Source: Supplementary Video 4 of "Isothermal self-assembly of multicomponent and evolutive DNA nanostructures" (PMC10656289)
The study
The authors mix a long single-stranded DNA scaffold (M13) with short "staple" strands in a magnesium-free NaCl buffer and study how they behave at constant temperature. No cells are involved.

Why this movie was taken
To follow individual origamis in real time. Sharp-triangle origamis lacking the staples of one side (Λ shape, with a free M13 fragment) were prepared by annealing and held by cholesterol anchors on a DOPC lipid bilayer on mica. The missing-side staples were added at t = 0. Tapping-mode atomic force microscopy in Tris-acetate, 1 mM EDTA, 100 mM NaCl, about 26 °C. This is a single-panel 375 × 375 nm crop of a larger movie, around the origami labelled D. Colour presumably shows height (brighter = higher); display range 0–10 nm until 47 min, then 0–7 nm. Scans about every 3 min; the full movie is given as 223 min. No clock or scale bar is visible in the first and last frames. Buffer was added at 63, 144 and 161 min, and more staples after 170 min.

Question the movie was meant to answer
Does the shape of this origami change over time after staple addition, and if so, where and in what way?

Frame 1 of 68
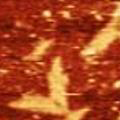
The system is a DNA origami: one long M13 strand that is folded when short staples base-pair with separate stretches of it and pull them together. In a sharp triangle, three trapezoidal sides of parallel helices close on one another. Here the annealing mix left out one side's staples, so two rigid arms should stay joined at a vertex while the M13 of the third side remains single-stranded and flexible. Cholesterol anchors hold the origami on a fluid lipid bilayer, probably leaving it some freedom to slide and bend. In sodium without magnesium, with EDTA, staple pairing is thought to be reversible enough at about 26 °C for strands to rearrange. The experiment asks whether the newly added staples can fold the missing side and change the origami's shape.

The origami is still an open Λ: two solid arms meet at a vertex, spread wider than a closed triangle's 60° corner, with no continuous side joining their free ends. The M13 fragment is not resolved, as expected for a thin, moving strand; small spots and streaks may be loose DNA or parts shifting under the tip. A short, separate bar lies beyond the gap; whether it is folded M13 of this origami or a neighbour's is unclear. Other origamis lie close by, one touching the vertex.

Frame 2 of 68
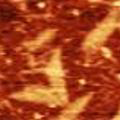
The origami remains an open Λ about one scan after the first frame: both folded arms stay joined at the vertex, their angle is essentially unchanged, and no continuous third side links their free ends. The newly supplied staples have therefore not visibly closed the triangle. Most of the displacement is shared by the neighbouring origamis, so it is image drift rather than folding.

The possible change is in the gap, where thin, broken strands now show more clearly beside the inner edge of the upright arm. These could be the free M13 fragment, probably stiffened and slowed where staples have paired with parts of it, since double-stranded stretches are easier for the tip to detect than a loose single strand. A strand shifting during the scan, or loose DNA, would look similar, so one frame cannot establish binding. The separate bar keeps roughly its place beyond the gap, which still does not show whose DNA it is.

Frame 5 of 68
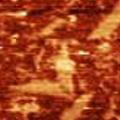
The origami is still an open Λ about nine minutes after the staples were added. Its vertex stays joined, its arms keep nearly the same wide angle and no side bridges their free ends, so pairing by the added staples, if under way, has not yet built a structure stiff enough to pull the arms together.

What changes is loose material around the upright arm. The strands in the gap largely vanish, and only faint fragments are back now, which weakens my earlier idea that paired staples had stiffened them. Taller material appears at the arm's outer edge, then across it, and now sits as a compact lump midway along it, close to where the arm was already raised. Such return to one region would fit a tethered M13 coil, perhaps partly paired and flopping over the arm, but adsorbed DNA or an aggregate dragged by the tip is equally possible. The arm's narrowed, blurred end is probably a scanning effect, since its outline was intact earlier in the interval. The separate bar persists without joining the Λ.

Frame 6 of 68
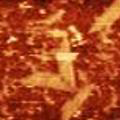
The origami is still an open Λ about eight minutes on, a longer gap than between the earlier scans: its vertex holds, and no continuous side spans the gap. The lying arm tilts perhaps a few degrees toward the gap, but that is too little to call a change, and the angle between the arms is the same. Staple pairing has therefore not yet visibly closed the triangle.

The upright arm's free end is clearer again, supporting the view that its earlier narrowing was a scanning effect. It now carries a short stub turned into the gap, roughly where a third side would begin. This could be M13 that staples have started to gather beside the existing helices, or loose DNA caught there, so it must persist to count as folding.

The raised lump is again midway along the same arm despite the longer gap, but it ends abruptly across the scan, suggesting mobile material moved during imaging. Irregular material also appears outside the arm's free end, while the patch beyond the lying arm is gone, consistent with weakly adsorbed DNA. The separate bar remains unattached.

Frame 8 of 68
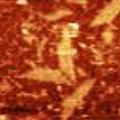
The origami has still not folded its missing side: the two arms remain joined at the vertex with their wide angle essentially unchanged. The stub at the upright arm's free end breaks up and then fades to faint fragments, so it fails the persistence test, and I no longer read it as an early third side.

The taller material at that end is more durable. It lies just outside the arm, then hooks over its tip, and is now a compact lump at the outer corner. This could be the M13 coil attached there, drawn together by reversible staple pairing, but adsorbed DNA gathering at the tip would look alike. The midway lump shrinks, while a thin forked strand appears in the gap; it reaches neither arm clearly and could be partly paired M13 or loose DNA.

The separate bar flattens, then tilts partly back, while the neighbouring origamis keep their orientation. It therefore seems to be mobile on the bilayer, with no visible rigid link to the Λ.

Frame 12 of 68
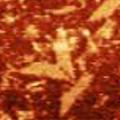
The free M13 may be gathering on the upright arm, but it has not yet folded into a side. The origami stays an open Λ, and its arm angle varies only within the scan-to-scan wobble. Raised material midway along the upright arm stays in place through every scan and is now broader and taller, with a knob on the arm's outer flank. This persistence makes attached material, possibly M13 partly paired with staples and resting on the arm, more likely than a passing particle, though an aggregate stuck there remains possible.

I was wrong to call the tip lump the more durable feature: it moves onto the tip, largely disappears, then returns, as a floppy segment or weakly bound DNA could.

In the gap, the forked strand breaks up and a short curved piece now lies nearer the upright arm, without bridging the free ends. Specks beyond the lying arm rearrange between scans, consistent with mobile loose DNA. The separate bar still shows no link to the Λ.

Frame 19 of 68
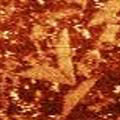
The upright arm loses its midway lump and is left as a smooth, evenly high bar of folded helices, while the origami stays an open Λ whose arms sit slightly closer, about 70° apart after about 75° before. Neighbouring origamis show no matching distortion, so the vertex has probably flexed a little, but this is far from closure. The lump persists at first and is gone by about 44 min, before the height range is narrowed; the image becomes sharper one scan earlier with the lump still in place, so its loss is real. This weakens my suggestion that M13 was gathering on the arm: a detached aggregate is now at least as likely, although a tethered coil could have slid off into the gap.

In the gap, a patch opposite the arm's free end persists, with a thin strand running from it toward the lying arm. For one scan, a narrow bridge links it to the upright arm's tip, then breaks into specks. This could be M13 partly paired with staples along the missing side's path, but passing loose DNA would look similar. The extra background specks begin with the sharper imaging, so they are not all newly arrived DNA.

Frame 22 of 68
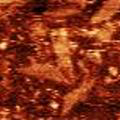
The missing side is still unfolded, but the upright arm's free end has changed: it has widened toward the gap. It was a clean taper at first; extra material then appears along its inner flank, together with a raised patch across the arm's upper half, and now the tip is broad, with a short spur pointing at the patch across the gap. Material recurring on the side where M13 should emerge would fit staples beginning to gather that strand against the existing helices. An earlier stub here faded within two scans, so this one must last to count as folding, and loose DNA could look the same.

The patch in the gap persists, though its strand toward the lying arm is now broken up. A thin line crossing from the arm's inner flank appears for only one scan, as a partly paired, mobile strand might.

The arms may sit slightly closer together, but not beyond earlier wobble. The streaks and overall dimming come just after the 63-minute buffer addition, so the lower apparent height is probably not unfolding.

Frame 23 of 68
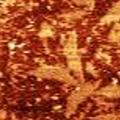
The missing side remains unfolded, but the DNA beside the upright arm's tip is now better resolved. The widening reported there splits into the arm itself and a short, thin strip along its inner flank, parted from it by a narrow cleft. The tip has therefore not thickened into a solid fold. Something has stayed beside it for another scan, as a stretch of M13 stiffened by staple pairing might, although loose DNA held against the arm remains possible.

Across the gap, the patch is more compact, and a short strand again runs from it toward the lying arm. The recurrence favours a tethered, mobile strand over passing debris, but breaks remain at both ends, so no connection to either arm is established.

The arms return to nearly full apparent height with the same angle between them, which supports the view that the previous dimming came from disturbed imaging and not from unfolding. Outside the vertex, the surroundings do change: the touching neighbour looks broader and a further bar lies beside it, so origamis are probably moving on the bilayer there.

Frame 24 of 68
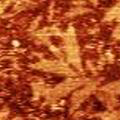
The DNA in the gap now looks like a loop connected to the origami: a band joins the patch to the upright arm near its tip, while a strand runs from the patch back toward the inner side of the vertex. M13 stiffened by staple pairing could become this visible, and an attachment near the tip favours a tethered strand over loose debris. However, the path bends through the gap instead of running straight between the arms' free ends, so this is probably at most a partly paired intermediate, not a folded third side. The earlier narrow bridge broke after one scan; this broader one must also persist. The separate inner-flank strip is no longer distinct and may have merged with the band.

The arms keep their angle, so any pairing has not pulled them together.

Below the lying arm, a broad, flat structure as high as the neighbouring origamis appears within one scan. It is probably another origami, or a neighbour's arm, that moved on the bilayer, since folding so large a structure here seems unlikely.

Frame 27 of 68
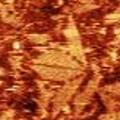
The Λ is still open, and the biggest change is probably a neighbour docking against it. The broad structure below moves up until it lies flush with the lying arm; the two first look like one wide plate, then resolve into two bands split by a thin seam. The upper band keeps the slit at the vertex, so I take it as the original arm and the lower one as a side of another triangular origami, whose central hole shows briefly. Sliding on the fluid bilayer explains this better than sudden folding; sodium screening of charge could help them sit close.

Both arms rotate slightly together, leaving their angle almost unchanged.

The loop fails its persistence test: its band to the upright arm breaks, so I overread it as a possible intermediate. A compact patch remains, now nearer the missing side's path but unattached. The upright arm's widening toward the gap persists, as gathered M13 might, although a better-resolved mitred end would look similar.

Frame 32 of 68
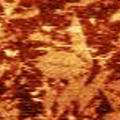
The missing side is still unfolded, but the DNA in the gap behaves increasingly like one tethered, partly paired strand. The patch stays in the gap through every scan, and from it a thin, tapering extension repeatedly runs to the upright arm's inner edge near the vertex, breaking up in one scan, re-forming, and looking fragmented again now. My last note called the patch unattached; this recurrence makes a flexible link more likely. Staples may have stiffened parts of the M13 while unpaired stretches still swing, though loose DNA held between the arms could look similar.

The upright arm's inward shoulder also persists. Its fixed position below a pointed tip fits the slanted end of a trapezoidal side, but a spur there recurs with changing length, and a fragment now lies between it and the patch, as a mobile strand might.

The neighbour has now stayed docked for about 24 minutes since it first lay flush, its seam only partly visible, so the contact is stable. The arm angle stays within wobble: no closure yet.

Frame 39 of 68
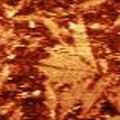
The strand in the gap behaves less like a floppy tether and more like a stiff bar, though the Λ's missing side is still not formed. The patch swings from lying nearly flat to a steep slant, then lengthens into a straight, wedge-like bar that points toward the inner corner between the arms and holds that course over the last two scans. Cooperative staple pairing could stiffen M13 this way. However, the bar's outer end now meets the formerly separate bar, so the two could equally be arms of another origami, which weakens my single-tether reading. Neither links the Λ's free ends.

The lying arm also gains material along its inner edge: a shelf recurs there and is now a broader strip, partly split from the arm by short clefts. Newly paired DNA beside the existing helices is possible, but sharp height steps along scan lines blur its true extent.

The upright arm now looks blunter, for one scan only. The neighbour stays docked across its seam, and the arm angle is essentially unchanged.

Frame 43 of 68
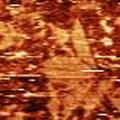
The M13 in the gap seems to be still rearranging reversibly, and the missing side remains unfolded. The bar first stays straight and pulls clear of the outer bar it touched. It then splits into a thin outer piece and a broad inner one, and is now a compact patch beside the upright arm, across a narrow cleft, with broken strands running toward the inner corner. Staple-paired stretches could be collapsing or re-pairing on one flexible strand. I therefore gave the stiff bar too much weight, and rigid arms of another origami now look less likely, though loose DNA is not excluded.

A band to the upright arm's tip lasts one scan, so contact there is not yet a stable link. That arm's tip is pointed again, so its blunting was transient. The lying arm's inner strip has shrunk, which argues against a lasting fold there.

The arm angle holds and the neighbour stays docked. Streaks, already present some minutes before the 144-minute buffer addition, obscure the seam and vertex.

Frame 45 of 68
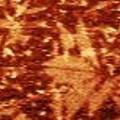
The DNA in the gap now seems to touch both arms, although the missing side is still not folded. The patch presses against the upright arm's inner flank. Below it, a narrow stalk reaches the lying arm's inner edge, so that patch and arms surround a small hole. The preceding scan, though badly streaked, already shows a band to the upright arm and a leg descending toward the lying arm. M13 partly paired with staples and attached to both arms would fit, but the contacts fall short of the free ends and the patch's thin outer tail points away from them. It could therefore be a misplaced or incomplete fold, or loose DNA lodged there. Earlier links broke within a scan or two, so this one must last.

A raised block on the upright arm near the vertex appears clearly only now and may be mobile material.

The seam to the docked neighbour returns, so its loss came from disturbed imaging, not fusion. The arm angle is unchanged.

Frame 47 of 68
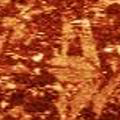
The origami now encloses a third-side-like strand, the closest it has come to a triangle, and this is probably M13 held by staple pairing at both arms. The stalk to the lying arm's inner edge persists through both scans. Above it, the patch stretches along the gap, then straightens into a slender bar roughly beside the upright arm, so the small hole becomes a tall, tapering one. Partial pairing could stiffen M13 this way.

It is not yet a correctly folded side: the bar is thin and uneven below, meets the lying arm short of its free end and leaves a spur outside. The new link at the upright arm's tip includes a tall streak along the scan direction, so mobile material may exaggerate it.

The raised block near the vertex shrinks to streaks and is then gone, as mobile material would. The upright arm seems to swing outward by about 5°, to about 70° from the lying arm, as the bar might require. Neighbouring origamis show no matching distortion, but the change is close to the measuring error, so it must persist. The docked neighbour stays put.

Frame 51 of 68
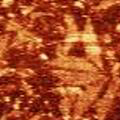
The third-side-like strand stays attached to the lying arm, but its link to the upright arm's tip breaks at once, so the missing side is still not correctly folded. The bar and the upright arm now end as two separate prongs, and their contact moves about midway down: a band there, then a broad touch, then a narrow cleft, and now a band again. A small hole, nearly filled at first, reopens below it. M13 anchored by staple pairing near the lying arm, with its upper part still swinging and sticking only briefly, would behave this way. The foot lasting about 14 more minutes makes passing debris less likely, though lodged DNA remains possible.

The raised block on the upright arm returns and recurs in every scan, so I dismissed it too quickly as mobile; tethered material is possible. Its straight edges along scan lines, shared with the band, mean imaging may exaggerate both.

The upright arm holds its outward swing, at about 70–73° from the lying arm in every scan, so the swing was probably real: the vertex can flex to make room for the incomplete side. The neighbour stays docked.

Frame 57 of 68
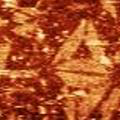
The missing side has now folded: the origami has gone from an open Λ to a nearly complete sharp triangle. The third-side strand keeps its foot and its separate upper prong at first, then thickens. Within about two scans, between about 178 and 185 min, it becomes a broad, straight side reaching the lying arm's free end, and the gap at the upright arm's tip shrinks from a wide notch to a thin cleft. The three sides now frame a compact triangular hole. Such a fast finish after long reversible wandering suggests cooperative pairing: once M13 lies in register, each bound staple probably helps the next, and simulations find such cooperativity in some designs, mainly from stacking between adjacent staples [PMC9479157]. The upright arm leans inward, from about 71° to about 62° from the lying arm, as closure would require. This follows the extra staples given after 170 minutes, which may have helped, though the timing alone cannot show it.

This makes lodged loose DNA an unlikely explanation for the earlier foot. The remaining cleft may be the normal seam between two sides or incomplete joining. The raised block breaks into streaks and moves to the upright arm's outer flank, so it is at least partly mobile. The neighbour stays docked.

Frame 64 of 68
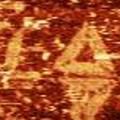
The origami keeps its newly folded side for about 24 more minutes, so closure is now a lasting state, unlike the strands and bands that broke within a scan or two. All three sides continue to frame one triangular hole. The cleft where the new side meets the upright arm's tip keeps changing: it shortens to a notch or pit, opens again along the whole corner, and only in the last scan is a joined corner with a small pit. The two ends may therefore stack and separate reversibly, or streaked scans may resolve a permanent seam unevenly; one joined scan does not show lasting attachment. With many staples holding the M13 in register, losing one should no longer reopen the side.

The raised material stays on the upright arm's outer half through most scans, so calling it mobile was too simple; an attached aggregate or excess strand is possible.

The lower neighbour's seam fades, then reopens wider, supporting contact without fusion. To the other side, an upright arm slides inward and tilts beside a lying bar, forming an open angle; it may be another incompletely folded origami moving on the bilayer.

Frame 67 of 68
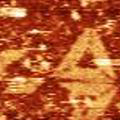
The origami holds its folded third side for about ten more minutes, so the closed triangle now looks like a stable product. Its three sides keep framing one triangular hole with no clear change in angle, which stays near 60°, probably because many cooperatively bound staples share the hold on the M13.

The corners remain unsettled: a cleft reappears at the upright arm's tip for one scan before a joined corner with a small pit returns, and a similar pit at the new side's other end varies too. Ends may be fraying and stacking reversibly, or the tip may be resolving a permanent seam unevenly. The raised material stays on the upright arm, favouring attachment.

The docked neighbour keeps its seam. The other neighbour's arm tilts steadily toward its lying bar, narrowing their angle. This could be an unfolded Λ flexing, in contrast to the closed triangle, or two origamis rotating independently, since their junction is not clearly visible.

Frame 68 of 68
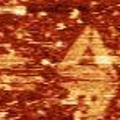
The origami ends the movie as a closed triangle: the new third side still spans both arms' free ends and frames the hole, so the fold survives another scan. The hole looks shallower beside the raised block, but this follows the scan lines and is probably not new pairing. The corner at the upright arm's tip keeps its small pit, while streaks hide the pit at the new side's other end, so the state of the corners remains unsettled. The block is still on the upright arm, as attached material would be.

Next to the closed triangle, the lumpy strands between the other neighbour's arms disappear, and a compact spot with a thin tail lies near the triangle's corner. That could be unfolded M13 collapsing or swinging, or loose DNA drifting. The neighbour's arms are too streaked to tell whether their angle narrowed further.

Overall, the shape changed at the missing side: short-lived contacts came first, then a strand kept a foothold on the lying arm for about half an hour, and rapid closure into a lasting fold followed.

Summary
An origami folds when staples pair with distant stretches of M13 and hold them together. In sodium without magnesium, pairing is thought to be reversible enough for wrong contacts to be undone. At 0 min this origami is an open Λ: two folded arms joined at a vertex, the third side's M13 not resolved. Until about 140 min, patches and strands, possibly partly paired M13 mixed with loose DNA, appear in the gap, touch the arms and usually break away within a scan or two. Meanwhile, from about 73–76 min, a neighbouring origami docks along the lying arm and stays. From about 144 min a strand keeps a foothold on the lying arm for about half an hour while its upper part still swings and the upright arm leans slightly outward. Between about 178 and 185 min, after extra staples were added (after 170 min), it thickens within about two scans into a broad third side. The closed triangle then lasts to the end at 223 min, with only its corners varying.

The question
Yes, the shape changes, at the missing side: an open Λ becomes a closed sharp triangle. The movie answers this clearly for the start and end states. Frames 1, 12 and 27 show the open Λ; frames 45–55 show a partial strand attached to the lying arm; frame 57 shows the nearly closed triangle, which persists in frames 64, 67 and 68. The route is answered only partly. Before frame 45, M13 cannot be told from loose DNA, and 3-minute scans are too slow for the final step. In the same experiment, origami B has a broad third side by about 104 min, before the extra staples, while C closes near 200 min. Late staples are therefore not required in general, but without a no-staple control it stays open whether they, the buffer additions or the tip influenced the timing here.

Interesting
1. Folding may start from one end. The foothold on the lying arm lasted about 34 minutes before rapid closure, suggesting a slow anchoring step followed by cooperative pairing. Moderately sure of the order, unsure of the mechanism. Test: withhold staples from either end of the side, or image faster, across many origamis.

2. The vertex behaves like a flexible hinge. The arms are about 74° apart in the first half hour, about 69° by 45–75 min, about 71° while the partial strand sits between them, and about 61° once the side forms. Only the last step accompanies closure; the earlier narrowing comes while the side is still open. Each scan is good to about 2–4°, and where the full field was compared across scans it showed less than 0.5° of distortion. Fairly sure the arms end closer, less sure of the smaller swings. Test: measure angles over many Λs and triangles, with and without vertex-bridging staples.

3. The neighbour stays docked side by side for about two and a half hours, its seam still visible. Triangular origamis can also pack closely on a DOPC bilayer, there in magnesium [PMC4560778]. Here the contact could reflect weak side-to-side attraction, shared staples or M13, or crowding. Sure of the contact, unsure of the cause. Test: vary sodium, origami density and anchor number, and see whether pairs separate.

